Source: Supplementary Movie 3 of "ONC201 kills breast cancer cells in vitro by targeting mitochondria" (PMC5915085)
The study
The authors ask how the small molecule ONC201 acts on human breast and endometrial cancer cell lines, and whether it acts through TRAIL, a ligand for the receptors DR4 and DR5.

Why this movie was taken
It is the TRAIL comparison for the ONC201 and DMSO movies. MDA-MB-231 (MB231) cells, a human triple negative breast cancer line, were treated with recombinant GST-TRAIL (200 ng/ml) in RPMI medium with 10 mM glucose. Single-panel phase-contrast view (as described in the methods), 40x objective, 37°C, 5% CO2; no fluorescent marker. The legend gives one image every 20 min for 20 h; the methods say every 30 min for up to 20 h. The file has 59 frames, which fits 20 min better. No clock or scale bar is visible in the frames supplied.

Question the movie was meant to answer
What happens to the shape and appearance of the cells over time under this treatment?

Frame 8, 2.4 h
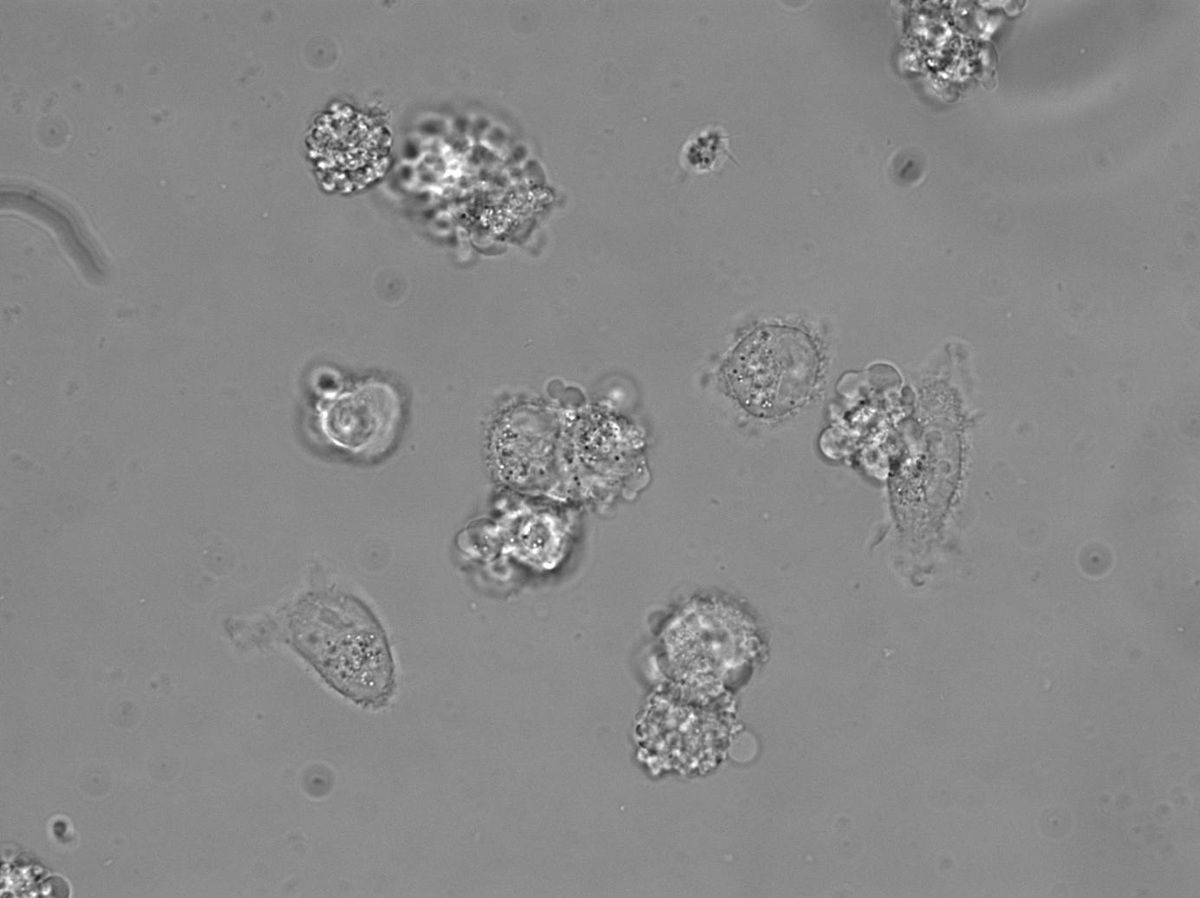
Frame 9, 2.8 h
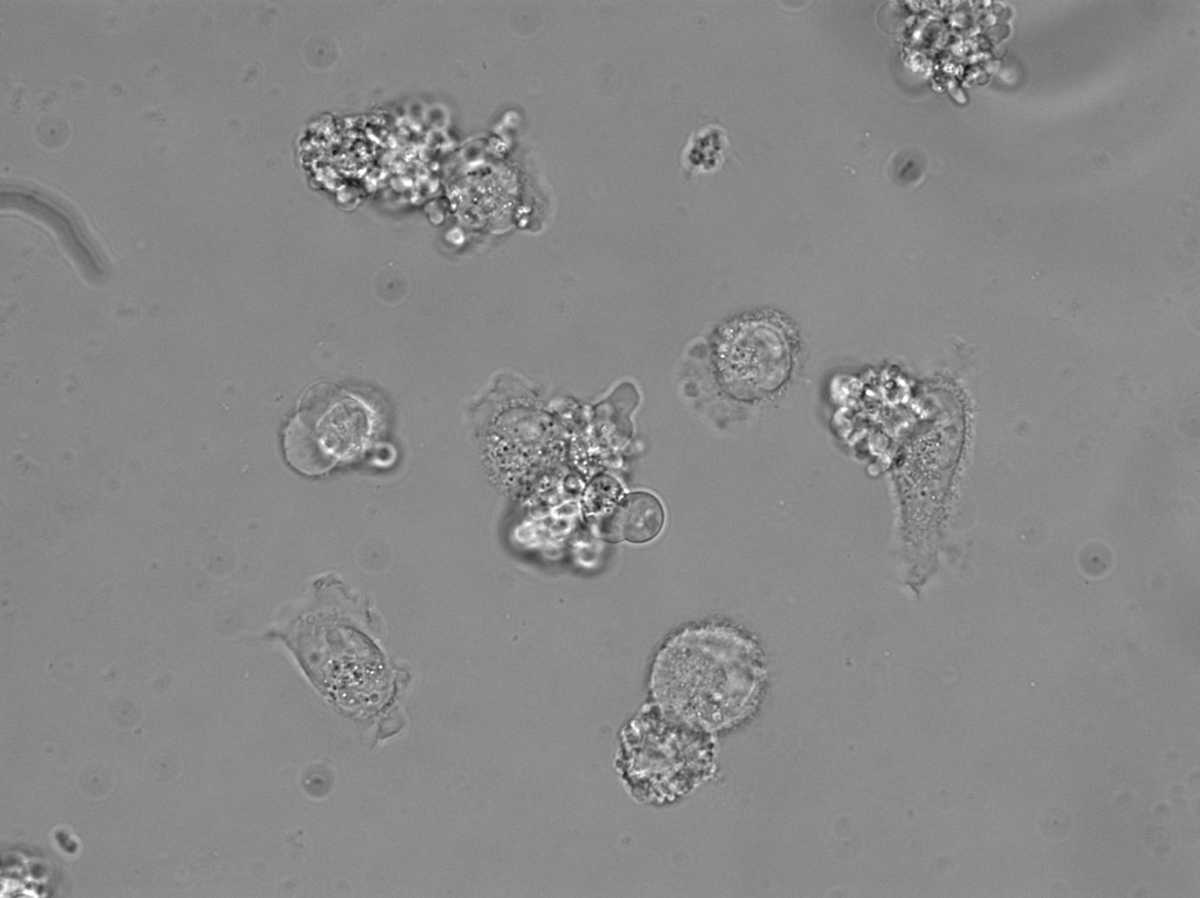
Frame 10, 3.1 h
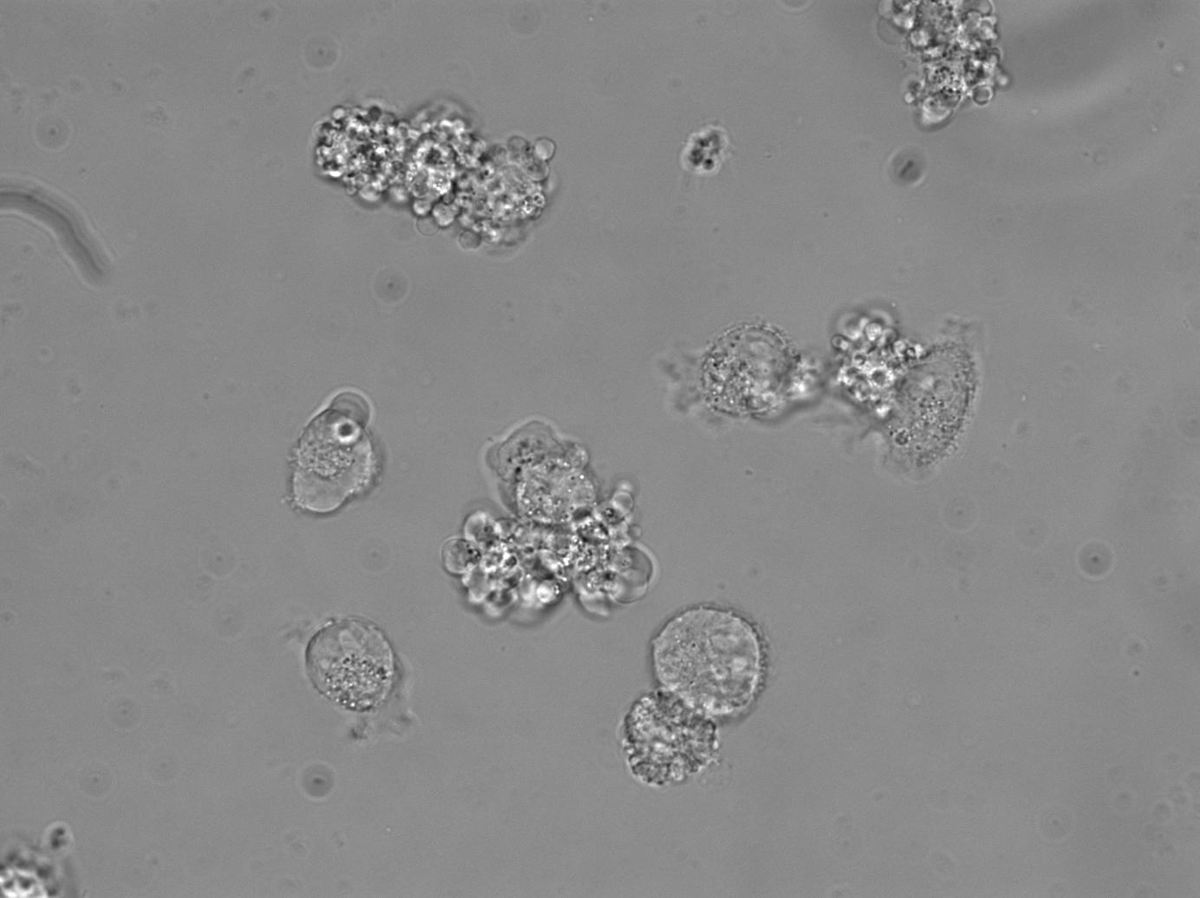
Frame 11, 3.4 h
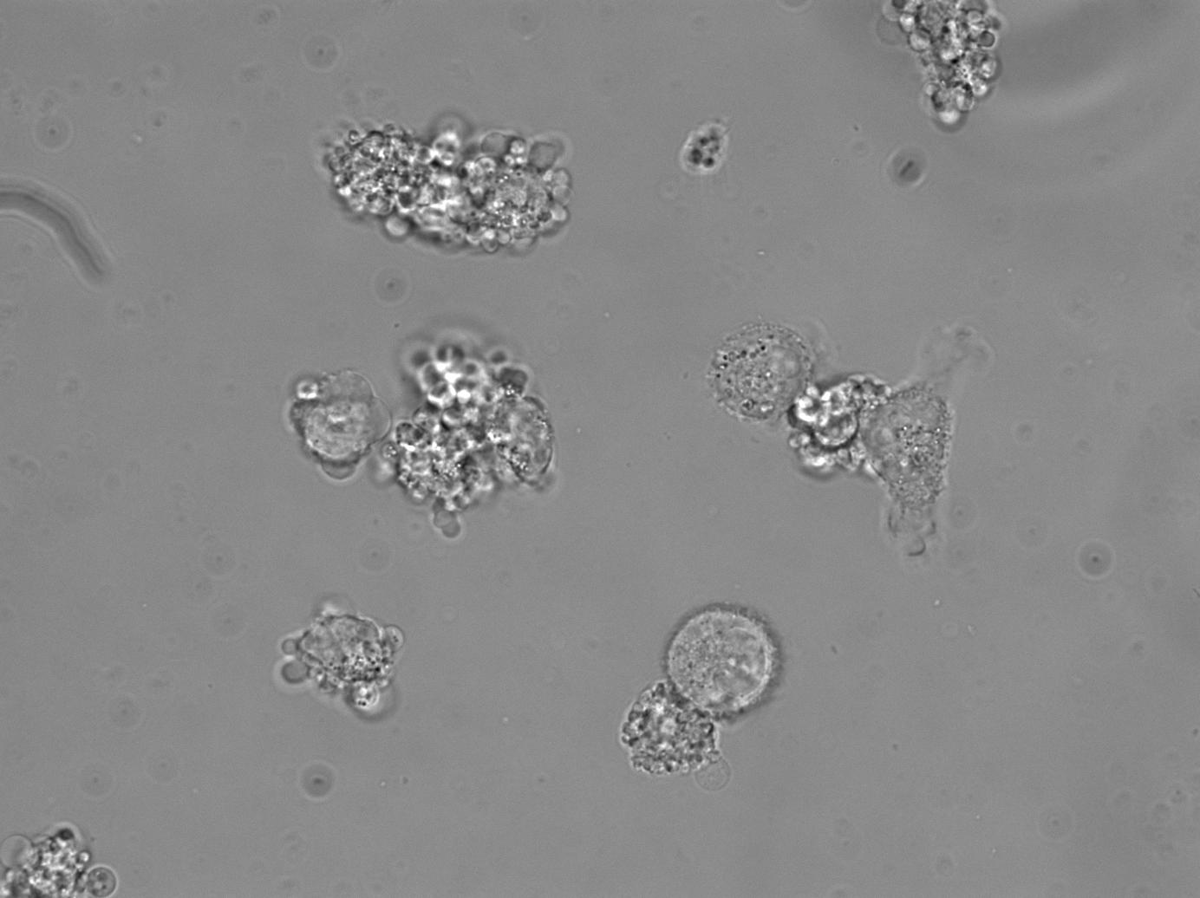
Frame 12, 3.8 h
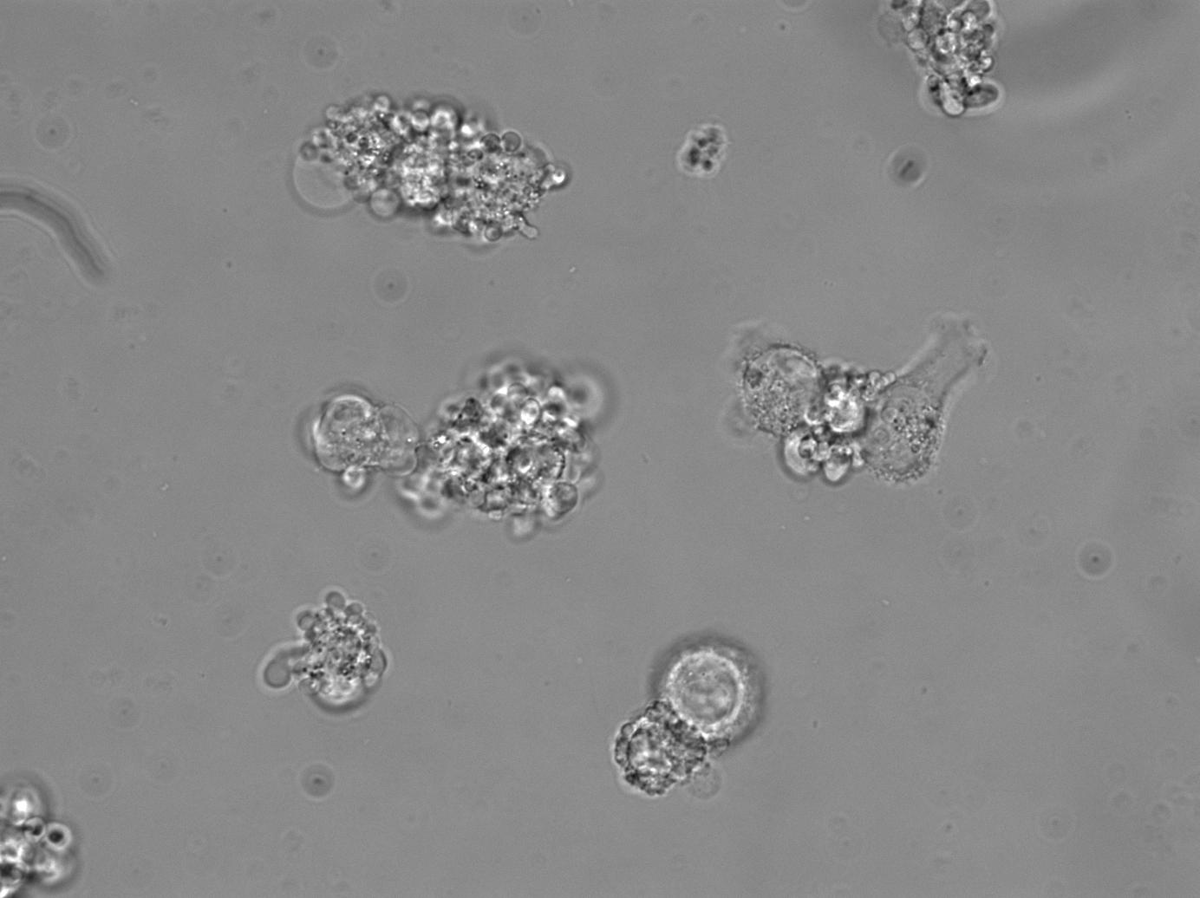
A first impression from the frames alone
One cell keeps remodelling blebs for almost the whole movie without a visible lytic collapse. This cell is blebbed by 0.3 h and its lobes still change at 18-20 h, alternating between broad clear lobes and tight knobs while its neighbours turn into static granules. Changing blebs normally need ATP, a contractile cortex and a largely sealed membrane, and apoptotic blebbing is usually much shorter. Partial caspase activation, failed mitochondrial commitment, or a sustained blebbing state without execution could explain it (inference). It may be binucleate or have a lobed nucleus, because two clear rounded compartments appear in it at 0 h.

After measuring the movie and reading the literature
One TRAIL-treated cell reshapes for 17 hours
In one movie of breast cancer cells given the death ligand TRAIL, one cell kept reshaping its surface bulges for about 17 hours and perhaps all 20, with broad lobes for the first 11 hours and small knobs afterwards, while the neighbours that were measured became nearly motionless remains within about 7 hours.

The limits come first. This is one cell in one TRAIL movie. No caspase, ATP or permeability marker, no inhibitor, no z-stack and no replicate is available, so the cause is untested, and change in the last three hours cannot be told from rolling.

TRAIL kills most cells in view quickly: they round, become knobbed, and the three settled neighbours measured are nearly motionless by about 7 h, later fading into flat granular remains. One cell left of the central mass behaves differently. It has edge blebs in the first frame and is round and blebbed in the second. In all 57 following frame pairs it cannot be superimposed on itself by rotation and shift: the best match is 0.56, against 0.96-0.99 for artificially rotated copies and mostly 0.85-0.97 for settled neighbours. Its outline shrinks by 24% in one interval near 9 h, and protrusions appear and vanish until about 17 h. It has not faded by 20 h.

Some measurements speak against a simple reading. A body in the top cluster matches itself just as poorly late in the movie, even when it looks granular and may only be rolling. A drifting body falls once to 0.41, settled bodies show brief dips, and the focal cell's area varies little after frame 50. I therefore hold active-looking reshaping to be seen to about 17 h, not 20.

The course has two phases: broad clear lobes to about 11 h, then small knobs. This replaces the reported alternation. The split was chosen after viewing, and focus may contribute. Two nuclei could not be established.

The best reading is a slow responder that blebs without full execution and then enters late apoptosis. The nearest paper opened describes larger dynamic blebs before smaller apoptotic ones in unattached stem cells. What is left as new is the duration, in a single cell. Ordinary blebbing of a poorly attached cell, or very prolonged apoptosis, remain open.

In the ONC201 movie both measured cells settle within a few hours of rounding; the DMSO movie was only viewed, and its blebbing starts too late for a fair test.

The paper calls TRAIL death classical apoptosis. Its Figure 1E is this field at 6 h and includes the cell, without comment. The supplementary TRAIL blot was read only as a legend. Variable timing of TRAIL death is ordinary, so interest is modest.

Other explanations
1. Apoptosis committed at once, with a prolonged execution phase and late lysis, about 20%. For: blebs from frames 1-2, TRAIL, apoptotic neighbours. Against: about 11 h of broad lobes before fine knobs.
2. Non-apoptotic blebbing of a poorly attached cell, little related to TRAIL, about 15%. For: already edge-blebbing at frame 1, mobile, large lobes. Against: later knobbed form; but DMSO is one field in different medium and cannot exclude it.
3. Passive rolling of a dead body: about 5% for the whole course, about 35% for 17-20 h alone. For: low match in the top body, drift, focus changes. Against, for the earlier course: 24% area change in one interval and transient protrusions to frame 50.
4. Early recovery from apoptosis, about 3%. Against: no re-spreading by 20 h, TRAIL not washed out.
5. Binucleate state as cause: cannot tell.

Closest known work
Nearest opened: PMC6414319 (passages), dynamic versus apoptotic blebbing in human embryonic stem cells. Same: larger dynamic blebs first, smaller apoptotic blebs with caspase-3/7 later, in cells that fail to attach. Differs: stem cells, no TRAIL, first few hours. Left as new: only the duration, about 17 h or more in 1 TRAIL-treated MDA-MB-231 cell.
PMC4979437 (passages): bladder cancer cells avoid secondary necrosis through glycolysis after death ligand plus Smac mimetic; sphere formation from fused blebs, not seen here.
PMC5655817 (passages): anastasis; differing lethal caspase thresholds; recovery after washout, not seen here.
Listed only, not opened: PMC10753850 (blebs as survival signalling sites), PMC8087448 (ROCK1 cleavage and blebbing), PMC12401683 (NINJ1 and apoptotic body lysis).
Title and abstract searches gave no report of this exact course; they do not search full text.

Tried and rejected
Drift and background focus change: rejected as the cause. In-plane rotation or shift of a rigid body: rejected. Low match as proof of activity: rejected by the top body, which may be rolling yet also scores 0.34-0.48. Active remodelling shown to 20 h: narrowed to about 17 h. Second long blebber as an established case: withdrawn to 'possible', because the top cluster overlaps and was measured only from frame 39. Free alternation of lobes and knobs to the end: replaced by a largely one-way shift near 11 h. Binucleation: undecided.

